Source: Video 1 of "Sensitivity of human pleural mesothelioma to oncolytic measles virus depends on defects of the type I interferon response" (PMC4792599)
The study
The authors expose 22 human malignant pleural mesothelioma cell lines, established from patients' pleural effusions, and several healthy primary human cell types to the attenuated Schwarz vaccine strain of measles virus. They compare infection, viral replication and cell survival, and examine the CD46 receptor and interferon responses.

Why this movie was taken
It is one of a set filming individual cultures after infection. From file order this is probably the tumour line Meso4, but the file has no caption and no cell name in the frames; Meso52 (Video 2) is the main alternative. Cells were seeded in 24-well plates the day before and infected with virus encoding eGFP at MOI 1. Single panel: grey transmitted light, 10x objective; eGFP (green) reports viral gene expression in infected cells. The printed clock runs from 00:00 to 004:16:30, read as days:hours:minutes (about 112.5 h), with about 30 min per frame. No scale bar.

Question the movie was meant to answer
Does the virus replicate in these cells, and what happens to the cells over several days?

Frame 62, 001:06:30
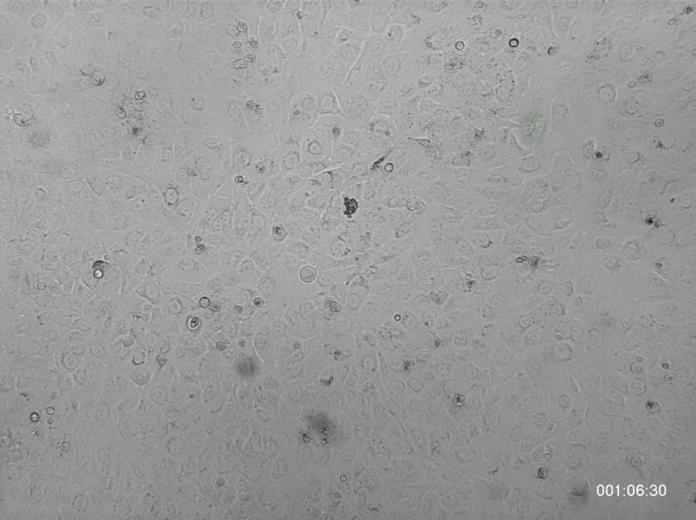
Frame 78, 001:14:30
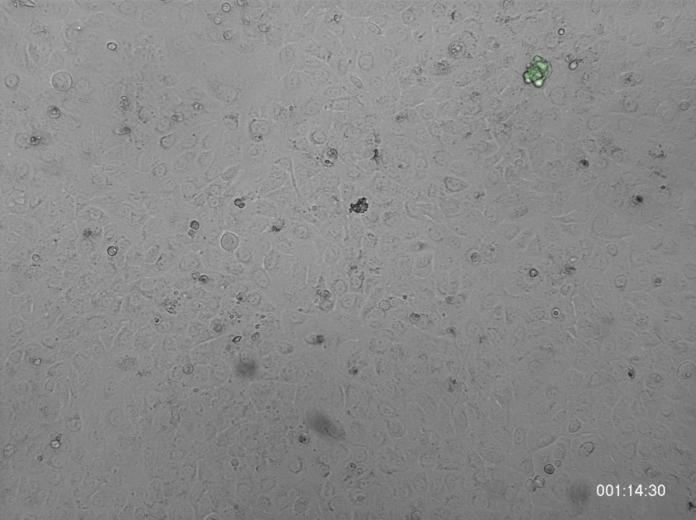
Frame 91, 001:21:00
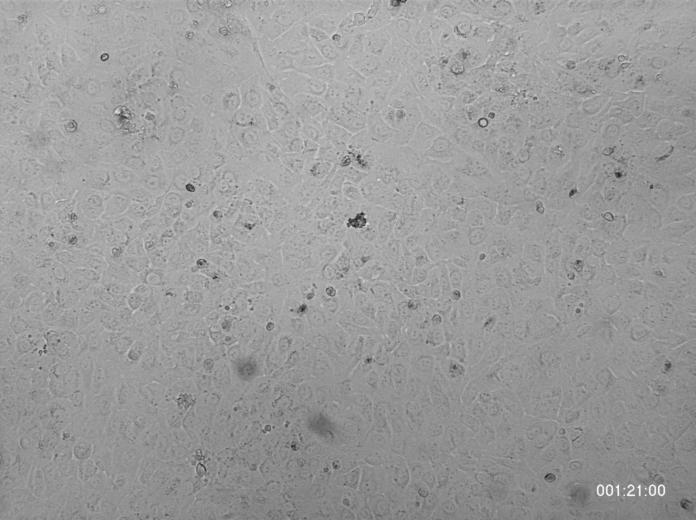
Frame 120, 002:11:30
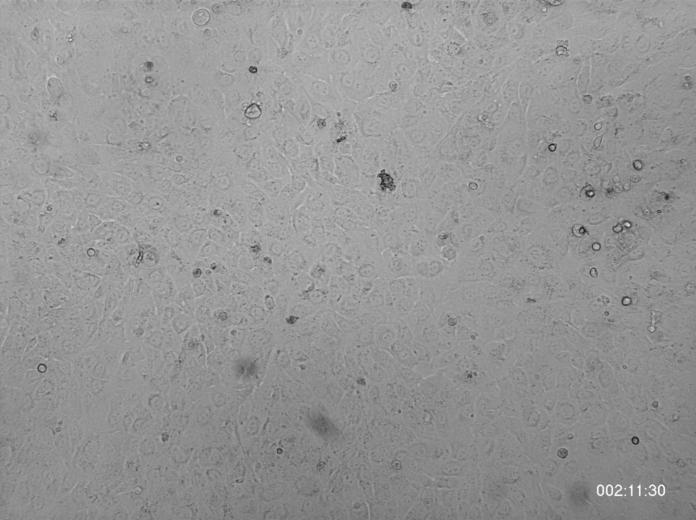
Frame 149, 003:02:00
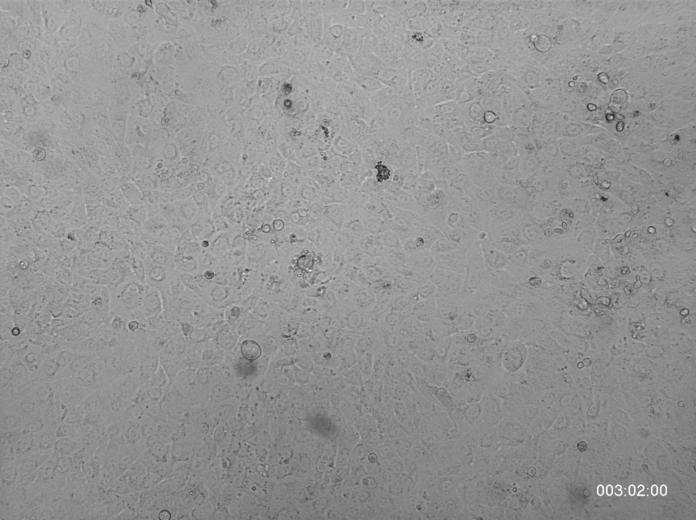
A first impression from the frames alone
Infection ends with its host cell: no visible second wave for about three days. Seen: the one positive cell loses all eGFP between frames 80 and 81 as its body collapses. No cell is positive from then to frame 226, and no new syncytium is recognisable around the site. Known: in permissive cultures measles spreads through H/F-mediated fusion with touching neighbours. Inference: the cell may have died before enough H and F reached its surface, neighbours may have been interferon-primed, or they may lack usable receptor. Rapid death of a permissive cell could itself be a containment mechanism.

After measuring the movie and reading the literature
One infected cell dies; no visible spread follows
In a culture that probably resists measles vaccine virus, the only visibly infected cell in the field bursts and loses its glow, and no other cell visibly lights up for the next three days, more simply because the culture was already resistant than because that cell's death stopped the infection.

What cannot be shown comes first: this is 1 cell in 1 field, with no interferon block, titre or viral RNA, and no clean repeat in 5 other movies opened. The event is solid; its cause is untested.

Measles vaccine virus normally passes between touching cells by fusion, so a positive cell in a permissive layer should seed a growing focus. Here it does not visibly do so. A scan of all 226 frames finds green only in frames 59 and 61-80, in one patch. The signal peaks at frame 72, keeps about 76% of its peak at frame 80 and is zero at frame 81, as the blebbing cell collapses into a ghost. Lysis is the natural reading. No colour appears in the following 146 frames, about 72.5 h. The overlay is clipped, dim infection would be invisible, and nothing after frame 81 proves the channel was live.

Was the death itself the barrier? Probably not the main one. At frame 56, before this cell lit up, the field had no positive object against 28 and 46 in s004 and s005. The layer already looked refractory, although density and line differ. In s003 one bright object was followed for 72 h while sampled positives in the field stayed at one to seven, so restricted spread does not need quick death. That support is imperfect: the object looks fragmented from about frame 196, tracking may have switched cells, and positive area grew over the movie. s005, by contrast, goes from scattered cells to nearly the whole field, so such filming reveals spread when it is strong.

Two limited-infection movies also argue against any general rule that infection ends with its host. In s012 new positives appear about 16 h after the first vanished, one near its site; in s003 positives persist to the end.

The paper supplies the likeliest cause. It reports no or very limited replication in Meso4 and Meso52 and ties insensitivity to type I interferon and Mx1, not CD46 level. Figure 1 and Supplementary Figure 1 are flat for these lines; such averages would hide one cell. Interferon in this field is inferred, and measles spread can stop without it in airway epithelium.

Verdict: a real, single escape cell in a probably resistant layer. Of the first reader's inferences, primed neighbours is best supported, receptor lack is weak, and death as containment is possible but untested. The proposed titration and co-plating with a JAK or caspase inhibitor would separate them.

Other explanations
1. Early host death aborts spread: about 12% as main cause. For: 10 h from first steady signal to lysis. Against: no other cell was positive before the death; the long-lived object in s003 without a large focus, with the caveats above.
2. Neighbours lack usable receptor: about 5%. For: anti-CD46 had no effect on replication in Meso4, uninformative where nothing replicates. Against: CD46 does not correlate with sensitivity, and RIG-I and MDA5 rise in all lines, which the authors read as entry.
3. Spread occurred but was hidden by the display floor, the small field or a green channel not live after frame 81: about 13%. For: exact-zero background and no later positive. Against: similar overlays show dim and spreading cells in s004 and s005, and Supplementary Figure 1 is flat for Meso4 and Meso52 over four fields.
Bleaching or focus as cause of the abrupt loss: very unlikely, since loss and collapse share one interval.

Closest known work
Nearest opened: PMC4792599 (source). Same cultures; reports absent or very limited replication in insensitive lines and links it to type I IFN/Mx1. Left as new: only the fate of one rare positive cell.
PMC5609906 (passages opened): MV-GFP at MOI 1 in mesothelioma lines gives syncytia and apoptosis at 48 h; permissive lines, fixed time points.
PMC10580916 (passages opened): measles foci in airway epithelium stop growing after 3-5 days by IFN-independent processes; differs in cells, receptor (nectin-4), focus size (about 10-1,000 cells) and cytopathic effect. A warning against assuming interferon here.
Abstract openings only: PMC7150866 (La Crosse virus in keratinocytes, multi-cycle replication restricted by interferon), PMC5326620 and PMC6679093 (death of infected cells as an antiviral mechanism): the general ideas are already known.

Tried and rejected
Bystander damage: dark-pixel density within 60 px peaked at 509 per 10,000 (frames 74-77, the dying cell itself) and fell to 75 by frames 114-117. The 60-130 px ring rose from 111-153 to 204 at frames 138-141 and later returned to 91-132; a debris cluster about 215 px away rose from 36 to 368. Floating debris and moving cells confound both, so damage to neighbours is neither claimed nor excluded.
s012 as a repeat: a positive present at frame 153 was absent at 155, but it sat at the top edge and may have left the field. New positives appeared at frame 220, about 16 h later, one near the old site; all were gone by 277. A second wave there cannot be excluded, which counts against a general 'infection ends with its host' rule.
s003 as a repeat: new positives up to frame 241 and a larger positive area also count against that rule.
Texture-peak cell count: not validated, not used.

